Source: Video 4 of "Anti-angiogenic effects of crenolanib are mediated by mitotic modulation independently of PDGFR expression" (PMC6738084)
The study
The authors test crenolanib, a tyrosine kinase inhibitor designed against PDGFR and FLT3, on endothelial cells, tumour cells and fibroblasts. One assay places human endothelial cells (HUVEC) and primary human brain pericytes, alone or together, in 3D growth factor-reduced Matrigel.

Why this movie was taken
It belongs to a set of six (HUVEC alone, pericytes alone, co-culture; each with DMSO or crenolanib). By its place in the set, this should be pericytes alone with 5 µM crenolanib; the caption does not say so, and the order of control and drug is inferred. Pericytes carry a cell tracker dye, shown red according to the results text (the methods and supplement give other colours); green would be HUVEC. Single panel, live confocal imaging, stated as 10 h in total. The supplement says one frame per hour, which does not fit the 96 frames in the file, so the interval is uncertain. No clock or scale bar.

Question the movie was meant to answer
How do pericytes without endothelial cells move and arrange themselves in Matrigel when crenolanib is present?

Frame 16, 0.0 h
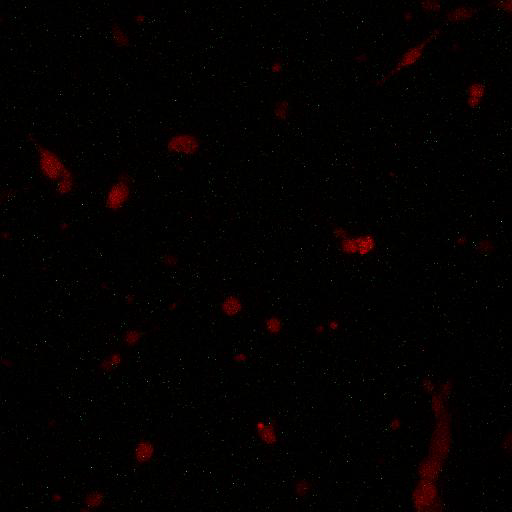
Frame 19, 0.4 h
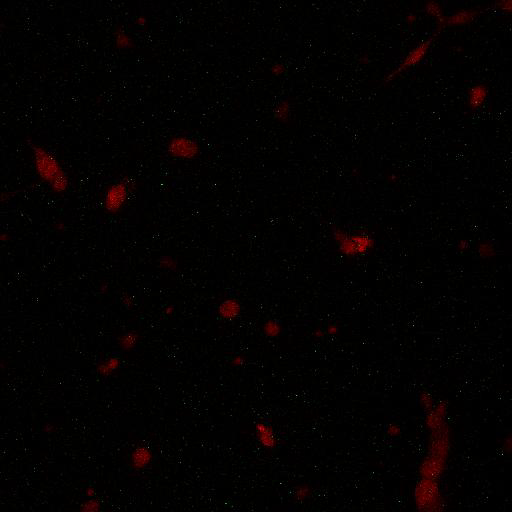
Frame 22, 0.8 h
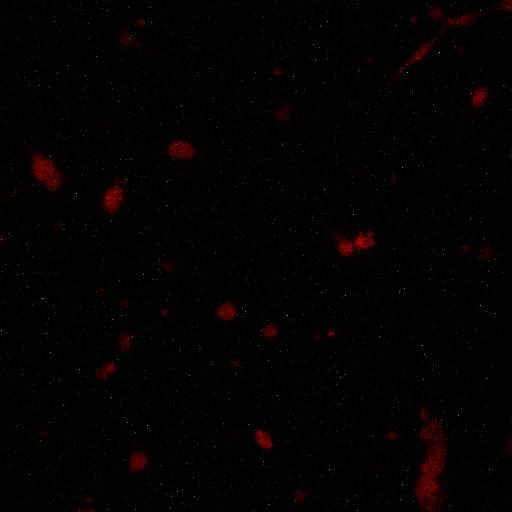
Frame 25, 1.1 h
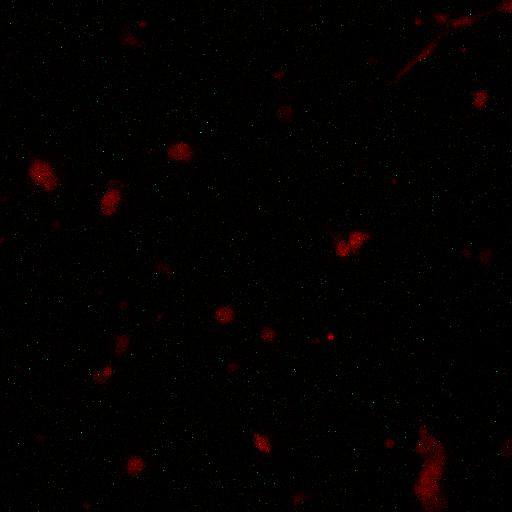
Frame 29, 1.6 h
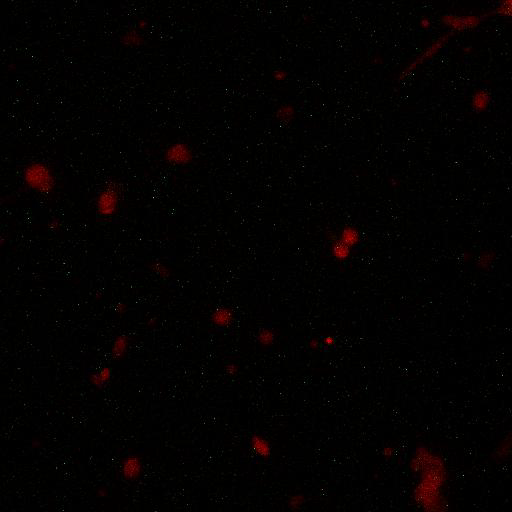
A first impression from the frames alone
Most elongated pericytes and pairs share one diagonal axis, which matches the stretch axis of the early shear. Around 3-4 h, structures that do not touch each other point along roughly the same diagonal, from lower left to upper right. They are the contracting spindle, the upper-left spindle, the doublet axis, the end-to-end pair in the lower left and the faint process near the strand. In the same hours, bodies in the upper field move toward the right while many in the middle and lower field move left and down. That is a shear whose stretch axis would lie on this diagonal. Cells in soft gels are known to align with strain and aligned matrix, so the pericytes may be reading a shared mechanical field instead of soluble cues. There are exceptions (the mid-field elongating cell, the tapered left cell at 0 h, a faint mid-left cell), and the sample is small.

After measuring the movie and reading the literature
Shared diagonal of pericytes: weak, no field shown
About half of the elongated pericytes (4 of 9 to 6 of 10) briefly point near the same diagonal, but another movie shows the same lean without that stretch direction, and none of five other movies shows cells lining up with the stretch around them.

The first reader saw separate pericytes along one diagonal that matched the stretch axis of an early shear, and suggested a shared mechanical field. The shapes are real, the shared axis is weak, and the field is not shown. With no beads, gel texture or cell-free control, the mechanism cannot be tested directly.

Spindle, upper-left body, lower-left pair, doublet and lower-right process do run from lower left to upper right around frames 36-46. Among all elongated bodies away from the edge, 4 of 9, 6 of 10 and 5 of 9 lie within 22.5° of that diagonal at frames 38, 42 and 48. Single frames do not reach significance for any shared axis (best p=0.052). Over frames 16-60, keeping each track's history, p is 0.12 if no axis is chosen, but 0.013 towards the fitted stretch axis of 57°. This speaks against pure chance, although the axis was proposed from the same movie. Nine bodies cannot exclude scatter of 30-40°.

Bodies move coherently until about frame 40, then slow. The deformation stretches both ways (+0.023, +0.086): uneven spreading plus drift, not simple shear. Its axis rests mainly on bodies near the upper edge drawn towards a corner clump; without them it is 86° ±55°, though in frames 1-16 it stays near 45° with wide limits. The spindle belongs to the same event, so the match is partly circular, and it was diagonal from the start. The doublet turned from 5° to 72°, while strain could turn it at most 2.4°. Something else turned it; contact rolling would suffice (inference).

In 0 of 5 other movies do bodies follow their own stretch axis at frame 38 (pooled order -0.15, SE 0.08, n=86). Video 3, inferred control pericytes, has the firmer axis (137° ±10°) and order -0.21. Video 2 shows a comparable lean (8 of 17, 7 of 15, 7 of 12) although its stretch axis is 109°. Isotropic noise argues against a scan artefact. Pointing at the nearest neighbour is an open rival: p=0.046 at frame 38, not significant later, and clear in Video 1.

The paper reports no orientation or strain: text, Fig. 1e,f and supplement text. Supplementary Fig. 3B could not be opened. Orientation towards neighbours through a strained gel is known for stem cells on fibrin (PMC2711623), and strain-guided extension is modelled for endothelial cells (PMC4133044).

Best reading, about 60%: local events in a small sample, over motion set by clumps at the field edge.

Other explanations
1. Bodies point at their nearest neighbour, local traction or contact (about 22%). For: frame 38 order to the nearest-neighbour direction 0.40, p=0.046, n=9; clear in Video 1 (0.60, n=18 and 0.74, n=22, p<0.001), which shows the test works. Against: frames 42 and 48 p=0.11 and 0.15; about zero in Video 3 (-0.07, n=16). Distances are in a z-projection.
2. Active alignment to a shared strain field (about 13%). For: p=0.013 towards 57° over frames 16-60; order 0.37-0.43, p=0.045 and 0.029 at frames 42 and 48; turns too large to be passive; in the earliest window the axis stays near 45° without the top band. Against: 0 of 5 other movies; axis rests largely on the top-band bodies; a cell beside the diagonal pair stays at 132-143° in frames 31-55.
3. Fixed-direction scan, blur or flow artefact (about 3%). For: lean in Video 2 and weakly in Video 3 (p=0.019 towards 45° at frame 48). Against: isotropic noise and compact bodies; no lean in Videos 1, 5, 6; pooled axis at frame 48 is 78°, R=0.25, p=0.006, not 45°.
4. Passive deformation by the strain (about 2%): too small by more than tenfold for the two bodies that turned.

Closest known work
Nearest: PMC2711623 (opened, passages). Stem cells on fibrin orient towards their nearest neighbour, and cells deform the gel up to five cell lengths away. Same: contractile cells influencing neighbour orientation through gel. Different: strain-stiffening fibrin, no pericytes; mutual alignment of long axes did not depend on distance. Left as new: at most a new cell type and gel, not demonstrated here.
PMC4133044 (opened, passages): model in which endothelial cells extend along matrix strain, giving head-to-tail pairs and networks. Same mechanism as proposed; simulation, other cell type.
PMC6834294 (opened, passages): multicellular contractility remodels Matrigel into networks. Same gel; no shared axis of isolated cells in the passages read.
PMC8202079 (not opened; abstract): pericytes respond to stiffness; no orientation in the abstract.
PMC5340096 (could not be opened): known only by title, cell contractility and alignment to static stretch.

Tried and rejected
Aspect ratio cut-offs 1.3, 1.5, 2.0 over 15 frames: one of 15 below 0.05 at >1.3 (frame 34, p=0.022, uncorrected), none at >1.5. Least-squares and robust affine fits, bootstrap, jackknife, permutation: axis survives dropping one body, not the top band. Compact bodies only: 52° for frames 16-29, 88° for 16-38. Permutation: affine fit significant (p<0.001), anisotropy itself not in the early windows (p=0.10-0.18). Track-rotation null and nearest-neighbour test added. The earlier wording 'close to chance' was too strong and is narrowed. Angular power was simulated, not injected into images. No drug claim is made: the label is inferred and there is one field per condition.

